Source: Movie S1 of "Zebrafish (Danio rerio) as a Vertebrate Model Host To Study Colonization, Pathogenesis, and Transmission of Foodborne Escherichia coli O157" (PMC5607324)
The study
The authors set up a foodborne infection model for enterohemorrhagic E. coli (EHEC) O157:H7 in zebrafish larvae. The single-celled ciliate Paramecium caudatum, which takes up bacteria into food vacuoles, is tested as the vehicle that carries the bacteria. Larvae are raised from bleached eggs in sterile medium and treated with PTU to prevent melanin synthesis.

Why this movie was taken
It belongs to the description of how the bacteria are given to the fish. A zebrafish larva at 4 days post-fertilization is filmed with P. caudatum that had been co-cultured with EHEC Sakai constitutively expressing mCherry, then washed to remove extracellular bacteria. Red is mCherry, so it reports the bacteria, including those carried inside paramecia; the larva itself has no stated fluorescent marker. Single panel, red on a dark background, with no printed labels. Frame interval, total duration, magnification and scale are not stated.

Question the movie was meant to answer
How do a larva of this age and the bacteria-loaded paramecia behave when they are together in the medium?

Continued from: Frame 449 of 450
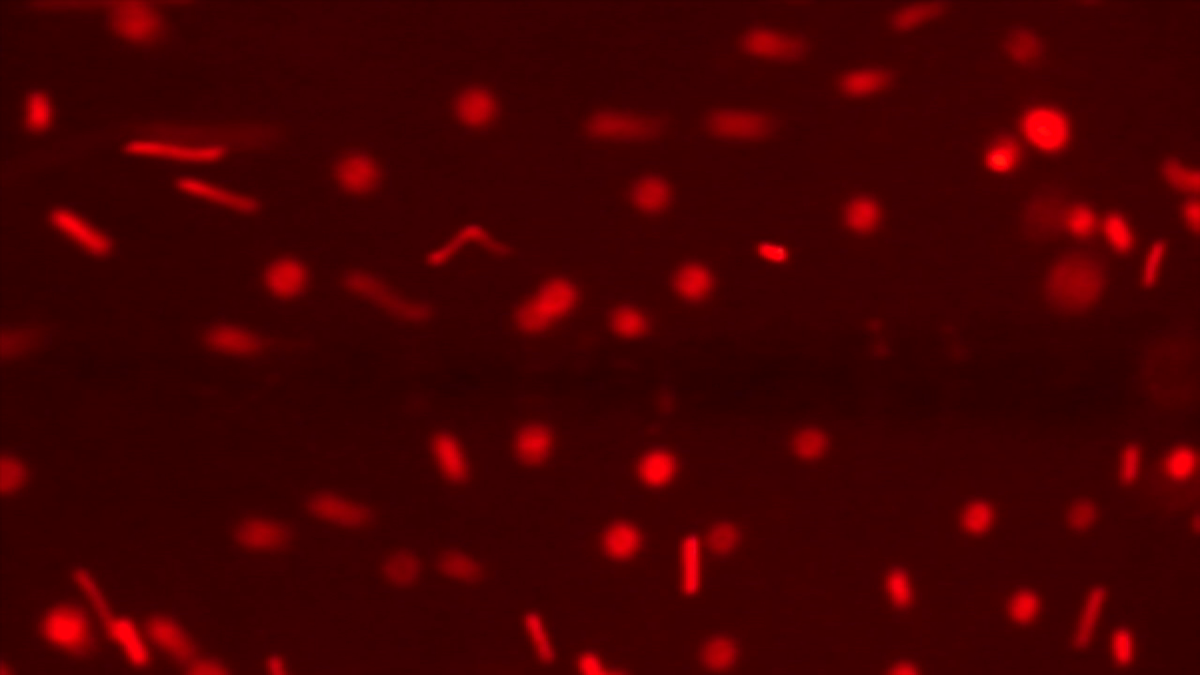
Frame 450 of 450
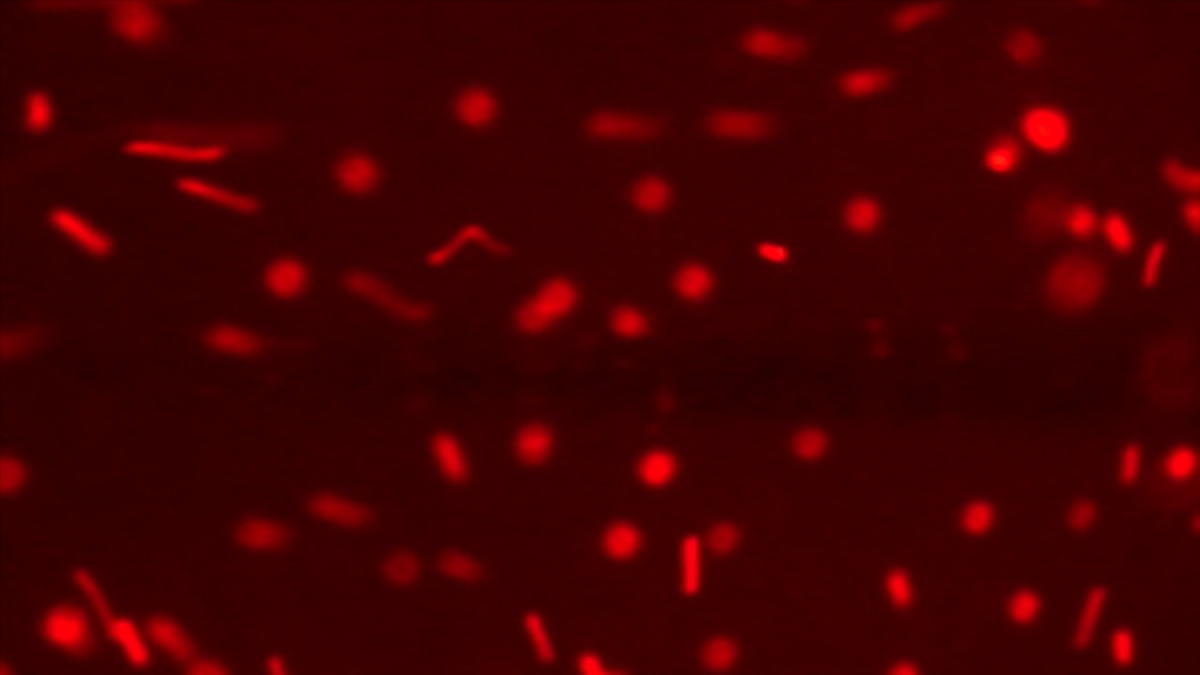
Neither the larva nor the carriers visibly change in this last step. The tail or rear trunk keeps its new course, and every mCherry streak and hook keeps the same shape and place. Carriers still moving fast enough to smear would have travelled on, and carriers that had stopped would have become compact, as they did after earlier bursts. The movie therefore most likely repeats its last image, and this is not evidence that the animal is resting.

The outcome of the final turn is thus unrecorded: it remains unknown whether the larva settled or swam on, or how quickly its flow died away. The mouth is still out of view, so the conclusion about feeding stands: fish and bacteria-loaded prey share the water and meet often, but this movie does not show bacteria being swallowed.

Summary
EHEC expressing mCherry are meant to reach the larva packed inside paramecia, so transfer depends on predator and prey meeting and on the fish swallowing. The larva moves in short bouts separated by rests. After a small forward nudge it holds still until frame 76, bursts away at frame 77, pauses at the margin and returns at frames 126–129. It swims forward at frames 153–156, turns at frames 258–261 and 297–300, leaves head-first at frame 383, and turns sharply again at frames 412–415 and 446–449. Between bouts it makes brief, nearly regular recoils toward its tail (frames 175–178, 195–197, 214–217 and 231–234; again about 329–332, 346–349 and 366). In the first series it darkens and blurs, then clears, as if fin strokes lift it and it settles. Its muscle-driven flow smears nearby carriers into arcs and streaks, which become compact again as the flow fades.

Between bouts, carriers wander on separate courses, probably by slow ciliary swimming. They pass over or under the larva, where its body often screens them until they reappear intact. An mCherry-channel signal travels with the trunk throughout, but its source is unresolved. From about frame 410 the whole scene also shifts, because the dish or view is probably being moved.

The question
The movie answers the question partly. It shows that larva and carriers share the water and meet often: carriers lie near the snout and eyes in frames 1–76, and touch an eye rim and the snout edge in frame 257. Bouts bring the fish among carriers and stir them. Ingestion is not shown. No clear strike or capture is visible, carriers that vanish can be explained by screening (reappearances at frames 234, 261 and 361), and the mouth is out of view from about frame 296. The eyes show no sustained inward turn in frames 134–256, where they can be measured: the angle between their long axes stays at about 20–35 degrees apart from one blurred image, whereas hunting starts with an inward turn of about 19 degrees [PMC4386024]. Without a scale or frame interval, speeds and encounter rates cannot be measured; the 450 frames hold only 184 different images, each shown two or three times, so event times are good to about two frames.

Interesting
The larva ignores prey at its snout and eyes (frames 58–76, 257). It may be too young, since hunting begins at 4–5 days [PMC9928868], or unmotivated, or unable to see them under fluorescence illumination. I am fairly sure of the absence of visible strikes, not of the cause. Infrared high-speed filming at 4–6 days, scoring eye convergence and strikes in light and dark, would test this.

The repeated recoils may be pectoral-fin strokes that hold position and depth; gill ventilation or weak body bending could also contribute. I am fairly sure of the recoils, moderately of the lift, and unsure of the fins. Side-view brightfield filming, with fin-removed siblings, would test this.

The trunk signal keeps dark gaps through bouts (frames 148, 257, 334). It could be swallowed bacteria, autofluorescent yolk or bacteria on the skin, with pigment cells shading it. In the study's later movie of an infected larva, bacteria instead form a narrow streak along the gut tube, though in a magnified side view. I am moderately sure that the gaps are tissue-fixed, unsure of the source. Unexposed siblings, confocal sections and gut plating would separate these.

The mCherry parcels are round, mostly about a quarter to a third of an eye-length, and slow, whereas healthy *P. caudatum* are elongated and swim fast. They could be vacuole contents in sluggish ciliates, or bacterial clumps or expelled vacuoles drifting freely. My confidence is low. Simultaneous brightfield and a ciliate membrane dye, with unloaded paramecia as controls, would tell.

